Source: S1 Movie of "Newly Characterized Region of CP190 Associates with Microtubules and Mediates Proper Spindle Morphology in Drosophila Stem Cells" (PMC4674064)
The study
CP190 is found in the nucleus in interphase and at centrosomes and the spindle in mitosis. The authors map its domains in cultured cells and in vitro, then use CRISPR to delete one region, the linker, from the fly's own cp190 gene (allele cp190ΔL) and examine dividing neuroblasts, the neural stem cells of the larval brain.

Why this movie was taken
It is the control for the mutant movies. A neuroblast in a brain dissected from a third-instar larva is imaged live. Genotype cp190ΔL/TM6: one linker-deleted copy over a balancer chromosome, treated by the authors as wild type. The single grey channel should be GFP-tubulin (ubi-GFP::tubulin), which labels microtubules; DNA and cell outline are not marked. One panel. The printed clock is min:s relative to nuclear envelope breakdown (0), from -05:30 to 18:30; 49 frames, so about 30 s apart. The bar is unlabelled, probably 5 µm as in the matching figure.

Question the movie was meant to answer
How are the microtubules arranged in a control neuroblast before, during and after mitosis, and what shape does the spindle take?

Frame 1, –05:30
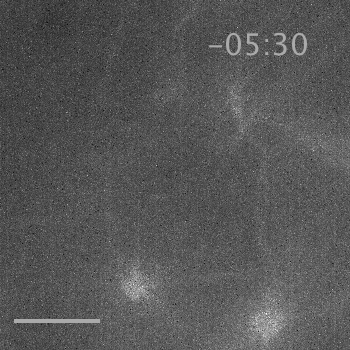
The larval neuroblast is a large stem cell that divides asymmetrically, renewing itself and budding off a small ganglion mother cell. Its spindle is organised mainly by two centrosomes, whose pericentriolar material nucleates microtubules, with chromatin adding others. In these cells, other work shows that one centrosome stays active through interphase at the apical cortex, while its partner sheds its material and regains it only near mitosis. CP190 sits in the nucleus in interphase and at centrosomes and the spindle in mitosis. This animal keeps one intact cp190 copy on the balancer, so it provides the control picture of aster growth, spindle shape and division against which loss of the linker can be judged.

Five and a half minutes before nuclear envelope breakdown, the cell should be in late G2 or prophase. GFP-tubulin is concentrated in two diffuse foci, probably centrosomal asters, and no spindle has formed. The tubulin-poor region above and between them probably includes the intact nucleus, which excludes tubulin until its envelope opens. The foci lie about 8 µm apart if the bar is 5 µm, so they could be this cell's separated pair, but with no outline marker the lower one could belong to a neighbour.

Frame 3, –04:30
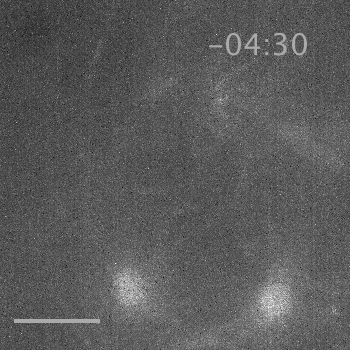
Both centrosomes are probably maturing for mitosis: over this minute both GFP-tubulin foci brighten, and the left one also broadens, as expected if each aster is gaining microtubules. In fly neuroblasts, Polo kinase drives this step by building up a scaffold of Spd-2 and centrosomin, which brings in γ-tubulin. A shift in focus could add to the brightening, but the asters also change position relative to each other. The frames were re-aligned to hold the left aster in place, so real movement has to be judged against the surrounding tissue. On that measure the lower, right aster moves about 2.3 µm, more than half of it in the first 30 s, and the left one about 0.9 µm, nearly all in the second. They stay 8–9 µm apart, so the line joining them turns more than it lengthens.

That movement fits motors such as dynein pulling on astral microtubules at the nuclear envelope or cortex, though no motor is visible here. The matched brightening makes a pair within one cell more likely than the neighbour I raised earlier. The region above and between them stays tubulin-poor, consistent with a closed nucleus, and no spindle has formed.

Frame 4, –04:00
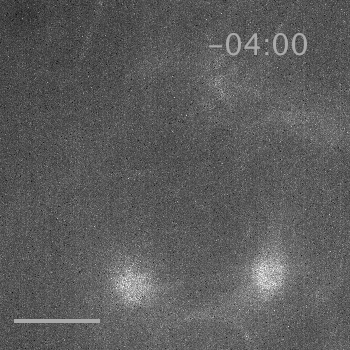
The neuroblast is still in prophase, and its two centrosomal asters both creep by a similar small amount. Because the frames follow the left aster, it looks still while the right one and the tissue around the cell slide past. Against that tissue, the left aster moves about 0.9 µm and the right about 0.7 µm, in roughly opposite directions across the line joining them. Their separation falls just slightly, from about 8.5 to 8 µm, close to what such blurred foci can resolve. Slight rotation of the neuroblast or its nucleus would turn the pair in this way, and so would motors pulling the two asters along the nuclear envelope; the frames cannot separate them, so my earlier appeal to dynein needs caution.

The left aster looks a little brighter, compatible with continued maturation, though focus could contribute. From the right aster, weak tubulin signal trails along both sides of the dark region, perhaps microtubules skirting the nucleus or cortex. That region has not filled with tubulin, so the envelope is probably still closed.

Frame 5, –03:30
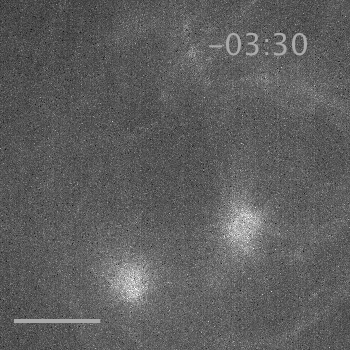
The neuroblast is still in prophase, and both centrosomal asters are moving around the probable nucleus, this time the left one more. The frames are aligned on the left aster, which therefore seems fixed while its partner and the tissue jump together. Relative to that tissue, the left aster moves about 2.4 µm and the right about 1.2 µm along the side of the tubulin-poor region. They move largely in opposite directions, so the line between them turns by about 25°. Sliding of both centrosomes along the nuclear envelope, pulled by motors on their microtubules, would do this; so would rotation of the nucleus or the whole cell, and no marker separates these.

The asters' projected separation falls from about 8 to 7.3 µm, so they are not yet parting; tilting of the pair in depth could shorten it too. The right aster looks broader and more diffuse, from either added microtubules or a focus change. Tubulin has not flooded the dark region, fitting a closed nucleus.

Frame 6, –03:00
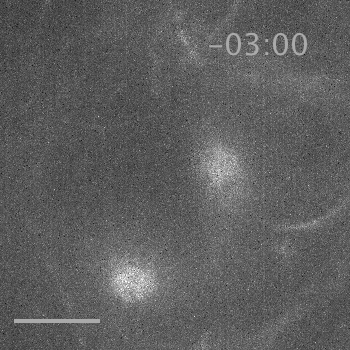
The right centrosome now does most of the travelling around the nucleus. Measured against the surrounding tissue, its aster moves about 3 µm in 30 s along the side of the tubulin-poor region, while the left aster moves only about 0.7 µm. This reverses the balance of the previous step, when the left aster moved further, so the two centrosomes take turns rather than one staying anchored. Rotation of the neuroblast within the tissue could still contribute, but it would have to move both asters by related amounts.

The line between the asters turns another 20–25°, and their projected separation recovers from about 7.3 to 8.4 µm. At roughly 0.1 µm/s, the movement is within reach of dynein at the nuclear envelope or cortex pulling on astral microtubules, but no motor is labelled. The moving aster is dimmer and trails weak tubulin signal behind it, possibly lagging microtubules or motion blur. The dark region remains unfilled and no spindle has formed, fitting late prophase with a closed nucleus.

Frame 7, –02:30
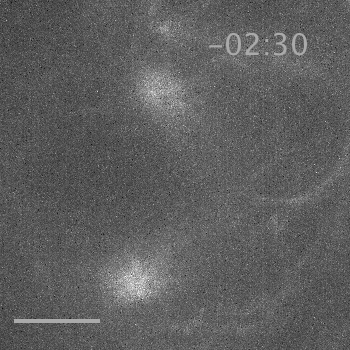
The two centrosomes are now clearly separating, bringing them to roughly opposite sides of the probable nucleus, where they can later form spindle poles. Relative to the surrounding tissue, the right-hand aster moves nearly 5 µm in 30 s, the fastest step so far, and its partner moves about 1.7 µm the other way. Their separation grows from about 8.5 to 11.3 µm and the line joining them turns about 30°. Rigid rotation in the image plane would not lengthen the gap, although tilt in depth might.

The tubulin-poor region now lies largely between the asters, supporting migration around a closed nucleus. The travelling aster trails a diffuse tail of tubulin, probably lagging microtubules or motion blur. A speed near 0.16 µm/s fits dynein pulling, still unseen here. In neuroblasts one centrosome is normally tethered at the apical cortex through interphase (PMC7433902), but neither aster stays put here and no polarity marker identifies the apical one. No spindle has formed.

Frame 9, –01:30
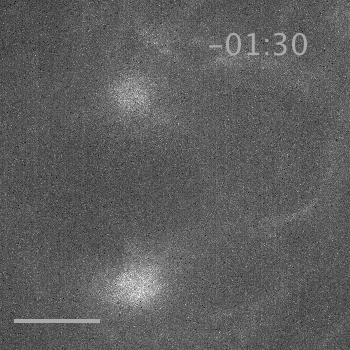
The neuroblast's centrosomes have nearly finished separating and are now close to opposite each other across the probable nucleus, which sets up the two future spindle poles before the envelope opens. Against the surrounding tissue the migrating aster slows sharply, covering about 1.5 µm and then 0.6 µm in successive 30 s steps after its leap of nearly 5 µm. Its partner only shifts back and forth by 0.5–0.8 µm. Their separation holds near 11 µm and the line joining them turns less than 10° more.

The slowing could mean that pulling forces on the asters are approaching balance, though no force or motor is visible. The migrating aster becomes rounder as its diffuse tail shrinks, as expected if trailing microtubules catch up or motion blur falls. It remains dimmer than its partner, from fewer microtubules or a different depth. Tubulin has not gathered between the asters, so the envelope is probably still closed and no spindle has formed.

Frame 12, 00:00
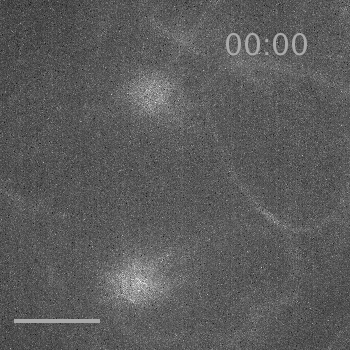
The neuroblast's nuclear envelope is probably losing its barrier function now, letting soluble tubulin enter the nuclear space. The region between the asters stays clearly darker than the cytoplasm beside it until –01:00, begins to fill at –00:30, and by 00:00, the authors' zero for envelope breakdown, has lost more than half of that contrast, though a trace of the dark disc remains. Gradual filling fits tubulin entering through a leaking envelope and supports my earlier reading of that region as the nucleus, lying between a centrosome pair in one cell, although a focus shift could also soften the contrast.

The two centrosomes have finished the bulk of their separation. They remain about 11 µm apart, and both rock back and forth by 0.6–1 µm relative to the tissue, without sustained travel. Faint rays reach from the brighter aster toward the nuclear region, but no spindle links the poles yet. With the envelope open, microtubules should be able to reach kinetochores, and chromatin-driven nucleation can begin, though neither is visible. The curved tubulin line beside the nucleus may be a cell border.

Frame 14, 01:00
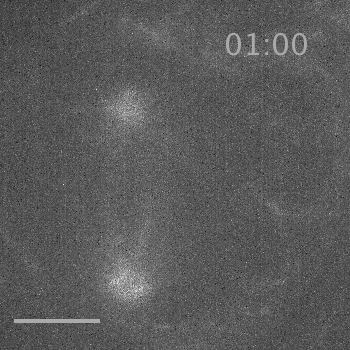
The neuroblast has begun building its spindle: microtubules now grow from the asters into the former nuclear space, whose last dark contrast is gone by 00:30. At 00:30 the brighter aster sends a ray about 3 µm long obliquely along one side of that region. By 01:00 its faint fibres point more directly toward the other pole, and a weak tubulin haze, slightly above the surrounding cytoplasm, spans much of the gap. This fits astral microtubules capturing chromosomes after envelope breakdown, perhaps helped by nucleation near chromatin and by tubulin gathering in the spindle region. Kinetochores and DNA are unmarked, so capture itself is not seen.

The poles come slightly closer, from about 11 to 10 µm, nearly all in the first 30 s as the dimmer aster moves about 1 µm inward; neither pole then moves more than 0.4 µm relative to the tissue. Early inward pulling through the new microtubules could do this, but so could tilt in depth. Both asters lose roughly a tenth or more of their tubulin signal by 01:00, possibly because microtubules are being redirected into the spindle, though focus may contribute. No dense bipolar spindle exists yet, as expected in early prometaphase.

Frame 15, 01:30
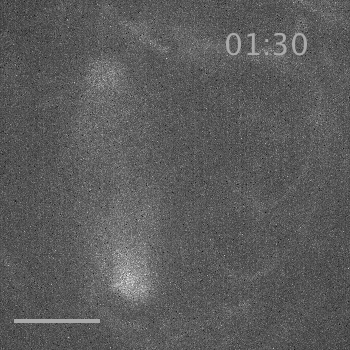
The neuroblast is now assembling a broad early spindle between its two centrosomes. The GFP-tubulin haze that was faint at 01:00 forms a continuous band about 4 µm wide reaching from pole to pole, and the brighter aster extends into it like a brush, so its microtubules increasingly point toward its partner. Growth from the centrosomes, nucleation near chromatin and branching by augmin could all contribute; the blurred signal cannot separate them from unpolymerised tubulin gathering there.

The poles also move apart, from about 10 to 12 µm. Relative to the surrounding tissue, the dimmer aster moves about 1.5 µm, almost straight outward, while its partner moves a similar distance but mostly sideways. Kinesin-5 sliding overlapping microtubules, or cortical dynein pulling the asters, could drive the lengthening, with cortical pulling more able to explain the sideways step; tilt may contribute. The inward movement I noted earlier was therefore not sustained. The outer aster becomes fainter, perhaps moving out of focus. Distinct kinetochore fibres are not resolved, fitting prometaphase.

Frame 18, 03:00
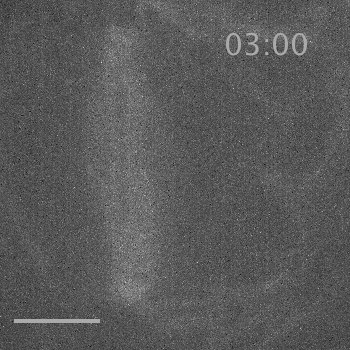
The neuroblast consolidates its microtubules into a long bipolar spindle, so it is probably in mid to late prometaphase. The brush from the brighter aster and the weaker array opposite now merge into a more even fusiform body, about 3–4 µm wide and narrowing toward the poles. At 02:00 and 02:30 the spindle shows brighter flanks around a dimmer middle, perhaps microtubule bundles passing around chromosomes, which are unmarked. Growth from kinetochores and chromatin, plus augmin branching, could be filling the spindle body.

The poles separate from about 12 to 13.5 µm in the first 30 s, then more slowly to between 14 and 15 µm. Judged against the surrounding tissue, both poles move outward: the weaker one about 1.5 µm, mainly early, and the stronger one about 2 µm, partly sideways. Two-sided lengthening fits Kinesin-5 sliding or cortical dynein, although flattening of a tilted spindle would look similar. The brighter aster fades markedly only by 03:00; this could reflect microtubules shifting into the spindle, but such an abrupt loss makes defocus likely. No chromosome segregation can be inferred yet.

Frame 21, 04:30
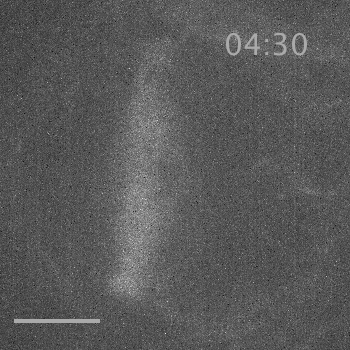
The neuroblast's spindle has stopped lengthening and is filling in, as expected in late prometaphase or metaphase, when outward sliding is balanced by depolymerisation at the poles and by tension from paired sister kinetochores. The poles stay between 14 and 15 µm apart until 04:00, then measure 13–14 µm at 04:30, a small drop that tilt or fading of the weak pole could produce. GFP-tubulin becomes denser along the spindle axis, with a dimmer flank on one side, suggesting microtubules bundling into kinetochore fibres, though focus may contribute and no chromosomes are marked.

The stronger aster brightens at 03:30 but then fluctuates and stays below its level before 03:00, so focus explains only part of that fading; the rest may be microtubules moving into the spindle body. The spindle turns roughly 10°, all after 03:30. Relative to the surrounding tissue it is the stronger pole that swings, by about 1.7 and then 1.1 µm, while the weaker pole moves no more than 0.5 µm in any step. Cortical dynein, which the Pins–Mud complex recruits apically in neuroblasts, could swing a pole this way, but no polarity marker shows which pole is apical. No anaphase is visible.

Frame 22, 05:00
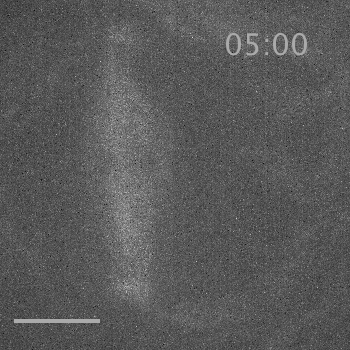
The neuroblast's metaphase-like spindle is rocking rather than elongating for anaphase, and its stronger pole does the swinging. In 30 s that pole moves about 2 µm relative to the surrounding tissue while the weaker one moves only about 0.5 µm, turning the axis by roughly 10° and undoing the previous tilt. In the frames the opposite appears to happen, because they are aligned on the stronger pole. Cortical dynein pulling alternately on that pole's astral microtubules could rock the spindle about its more stable end, though no motor is marked.

The poles are again between 14 and 15 µm apart, so the drop at 04:30 was probably tilt or a poorly resolved weak pole rather than real shortening. The half-spindle nearer the weaker pole looks broader, with faint flanks that make it about 4–5 µm across, and more diffuse GFP-tubulin. Spreading microtubule bundles or a change of focal plane would both fit. Microtubule signal still runs continuously between the poles and no midzone has formed, so nothing here indicates anaphase, though chromosomes are unmarked.

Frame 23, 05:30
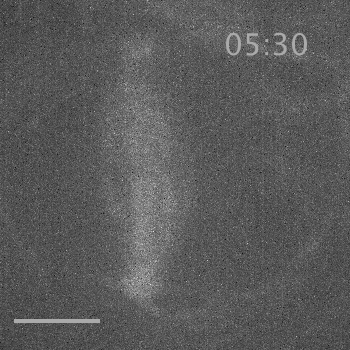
The neuroblast still holds a metaphase-like bipolar spindle, and its microtubules now spread more widely around the middle. Faint GFP-tubulin strands flank a denser core on both sides, giving a body about 5 µm across that narrows toward each pole. Kinetochore fibres in the core with looser bundles skirting the chromosomes could produce this, but a different focal plane could too, and DNA is unmarked.

The spindle now shifts sideways almost as one body: both poles and the middle move about 1 µm the same way relative to the surrounding tissue, which itself stays nearly still. The axis turns just a few degrees, so pivoting has given way to translation, as would happen if cortical pulling on the two asters were similar. The projected pole distance falls from 14–15 to 13–14 µm, as at 04:30, and tilt would explain it as well as shortening.

A short ray now stands out beyond the stronger pole, probably astral microtubules reaching toward the cortex, where dynein could pull. Without elongation or a clear midzone, there is no sign of anaphase.

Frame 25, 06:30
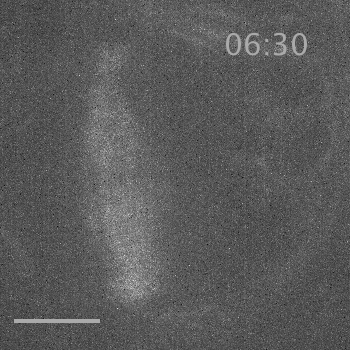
The neuroblast still holds a metaphase-like spindle, which is being rocked rather than pulled into anaphase. Almost nothing moves until 06:00. Then the stronger pole moves about 0.9 µm one way and the weaker about 0.5 µm the other, relative to the surrounding tissue, while the spindle's middle hardly moves, so the axis turns some 6° about a point within the spindle. Opposed sideways pulls on the two asters by cortical dynein could do this; rotation of the cell or tilt remains possible. The pole distance stays near 13 µm.

GFP-tubulin fills both half-spindles but is slightly weaker between them by 06:30, where aligned chromosomes might interrupt the microtubule bundles; DNA is unmarked and focus could mimic this. The poles are not separating, so sister separation cannot be inferred.

The ray I called astral at 05:30 may belong partly to a faint curved line seen beside that pole at 06:00, perhaps cortical microtubules or the cell border.

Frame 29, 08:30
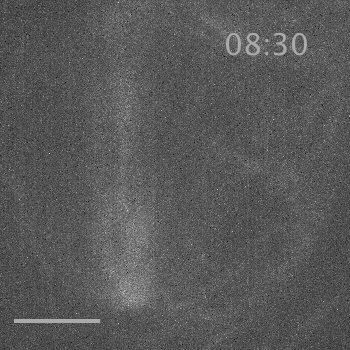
The neuroblast has probably entered anaphase: its spindle begins sustained elongation while losing much of its microtubule mass. After a last few degrees of rocking by 07:00, the axis changes little. The poles go from about 13–14 µm apart to 14–15 at 08:00, then roughly 16 by 08:30, although the weaker pole is now so faint, and so near the edge of the view, that its position is uncertain. Both poles contribute: the weaker one moves about 0.7 µm outward by 08:00, and the stronger one about 1.2 µm outward between 08:00 and 08:30.

GFP-tubulin fills the spindle until 07:30, then drops by about a quarter at 08:00, rather more in the half nearer the weaker pole. By 08:30 a thin axial strand remains there. Once APC/C triggers cyclin B and securin destruction, kinetochore fibres shorten while interpolar bundles persist and slide apart; this pattern fits that, but defocus could add to the dimming, and chromosomes are unmarked. Kinesin sliding or cortical dynein could drive elongation. No clear midzone or furrow is visible yet.

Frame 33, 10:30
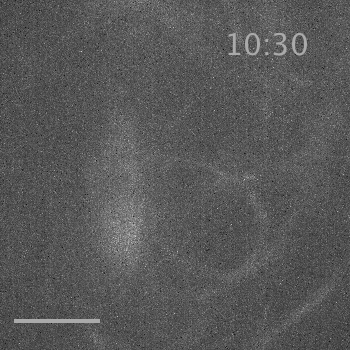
The neuroblast appears to move from anaphase into telophase, remodelling its spindle into a central array while cytokinesis probably begins. At 09:00 the stronger aster detaches visually from the GFP-tubulin body, leaving a dim gap where segregated chromatin could lie. By 10:00 that pole has moved about 2 µm outward and faded, while the nearest tubulin mass holds almost still. The weaker pole is not resolved, so I cannot measure full spindle length.

Two tubulin masses joined by a thinner neck fit opposing halves of the central spindle. There, in other fly cells, the kinesin Pavarotti and its partner Tumbleweed gather microtubules and Pebble activates Rho to drive actomyosin constriction. The masses draw closer by 10:30, perhaps as the array compacts. A curved line, probably cortex with microtubules beneath it, reaches toward the neck from one side by 10:00, suggesting a furrow; its opposite side is unseen. The line also shifts inward about 3 µm overall, so changing focus or a neighbour's border remains possible.

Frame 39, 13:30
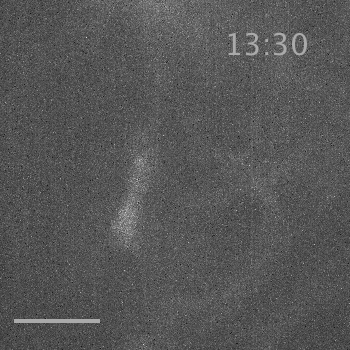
The neuroblast is probably constricting its central spindle into a midbody-like bundle as cytokinesis proceeds. The broad, diffuse GFP-tubulin body narrows from about 3 µm to 1.5 µm, steadily from 11:00 onward, and its visible length drops from about 9 to 6 µm. By 12:30–13:00 it has a slim waist between wider ends, the shape expected if an actomyosin ring squeezes antiparallel microtubules from both daughters. Loss of peripheral microtubules and sharper focus could also narrow it, and no ring or membrane is labelled. The bundle turns roughly 15°, perhaps as the daughters shift, though tissue movement would look similar.

The curved line that I took as a possible furrow now seems more likely a neighbour's border or another stretch of cortex: it outlines a rounded area beside the spindle and fades without following the bundle inward. The two ends differ in brightness, but without cell outlines they cannot be assigned to the neuroblast or ganglion mother cell. Tubulin still bridges the waist, so abscission has not been shown.

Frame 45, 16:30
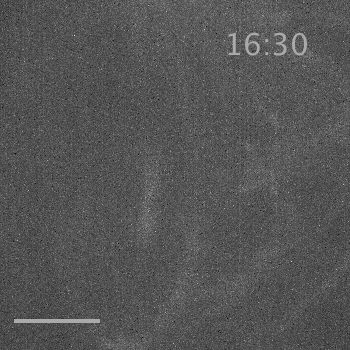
The dividing neuroblast's probable central spindle keeps thinning and losing microtubules, fitting late telophase, when the furrow has packed the bundle into a midbody and its microtubules begin to disassemble. Through 15:00 GFP-tubulin forms two unequal lobes joined by a weaker waist, as expected of microtubule arrays from the two daughters meeting at a constriction. By 15:30 the structure is a slimmer rod, about 1 µm wide instead of 1.5, while its length falls only slightly, to about 5 µm. Continued narrowing with little shortening fits sideways compaction and loss of outer microtubules.

The signal weakens gradually, then drops at 16:30, when the brighter end nearly matches the other. That last step may be defocus, because the bundle also blurs and shifts about 1 µm; bleaching may add to the slow decline. A faint tubulin line appears beside the bundle from about 16:00, perhaps a cell border or cortical microtubules, but it cannot be assigned to a daughter. The bundle remains continuous, so abscission is not shown, and reformed nuclei are not resolved.

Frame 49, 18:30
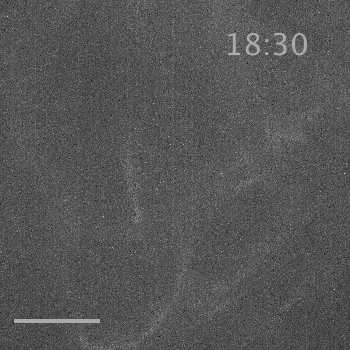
The dividing neuroblast's probable midbody bundle is reduced to a thin remnant, as expected in late telophase when central spindle microtubules disassemble and the rest are tightly packed. At 17:00 its end nearer the originally stronger pole becomes compact and brighter again, so part of the drop at 16:30 was defocus, although the bundle as a whole keeps losing tubulin. It then fades and slims to roughly 0.5 µm by 18:30, still about 5 µm long. It also turns about 10–15°, perhaps as the daughters or tissue shift.

A rounded tubulin outline sharpens just beyond that same end by 18:00–18:30. It could be microtubules beneath one daughter's cortex, or a neighbour; neither daughter's identity nor its size can be assigned. The remnant persists, so abscission is not shown.

Overall, this control cell probably went from two separated asters, through a long, tapered bipolar spindle, to a narrowing central bundle within 18.5 min of envelope breakdown, giving the reference for the linker mutant.

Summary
The larval neuroblast uses two centrosomes to place its spindle poles, then fills the space between them with microtubules from centrosomes and probably also from chromatin. The frames were re-aligned to follow one aster, so its stillness is not real; movements here are judged against the surrounding tissue. From –05:30 to –04:00, two GFP-tubulin asters lie beside the probable nucleus. Both then travel around it, in largely opposite directions and mostly between –04:00 and –02:30, ending roughly opposite and about 11 µm apart if the bar is 5 µm. Contrast at the nucleus is more than half lost by 00:00, the authors' envelope breakdown, and gone by 00:30.

Microtubules enter that space from 00:30, join the poles by 01:30 and form a tapered spindle about 14–15 µm long by 03:00. This spindle persists to about 07:00, rocking within the cell. Elongation from both ends and tubulin loss from 07:30–08:30 suggest anaphase. A probable central spindle follows, narrowing from 11:00 to a strand roughly 0.5 µm wide at 18:30. Chromosome segregation, furrow closure and abscission were not shown directly.

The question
The movie answers this partly: clearly for spindle shape, less so before and after. Before mitosis, microtubules are concentrated in two separating asters around a tubulin-poor nuclear region (–05:30 to –00:30; –02:30 is clearest). During mitosis they form one straight, bipolar, fusiform spindle, three to four times longer than wide, tapering to two poles of unequal brightness (03:00 to 07:00; 06:30 is clearest). Afterwards they probably form a waisted central spindle, then a thin midbody-like bundle (10:30 to 18:30). Low contrast, focus changes and missing DNA and outline markers hide exact stages, daughter sizes and interphase arrays. One cell cannot show the normal range, or what the linker does.

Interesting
1. Both centrosomes migrate, about 9 and 5 µm from –04:30 to –02:30, and not in step: the left leads at –03:30, the right at –03:00 and –02:30, peaking near 0.16 µm/s. In neuroblasts the daughter-centriole centrosome is normally tethered apically through interphase (PMC7433902), yet neither aster stays put here. I am confident that both move, but not of the cause, since rotation of the cell or nucleus could contribute. Imaging Centrobin, which marks the apical daughter centrosome, with a cortical polarity marker and a cell outline would test this.

2. The spindle rocks by up to 10° between 03:30 and 07:00. The stronger pole swings 1–2 µm at 04:00–05:00 while the weaker one barely moves, the reverse of what the aligned frames suggest. Confidence is good for the movement and low for mechanism; cortical dynein recruited by Pins–Mud is one candidate. Three-dimensional tracking relative to the cell outline, in controls and mud mutants, would test it.

3. Spindle tubulin drops by about a quarter at 08:00, slightly more in the weaker-pole half, as elongation begins. Half-spindles might disassemble unequally at anaphase, but defocus is a strong alternative, so confidence is low. Z-stacks with histone and centrosome markers, measuring total tubulin per half-spindle, would decide.

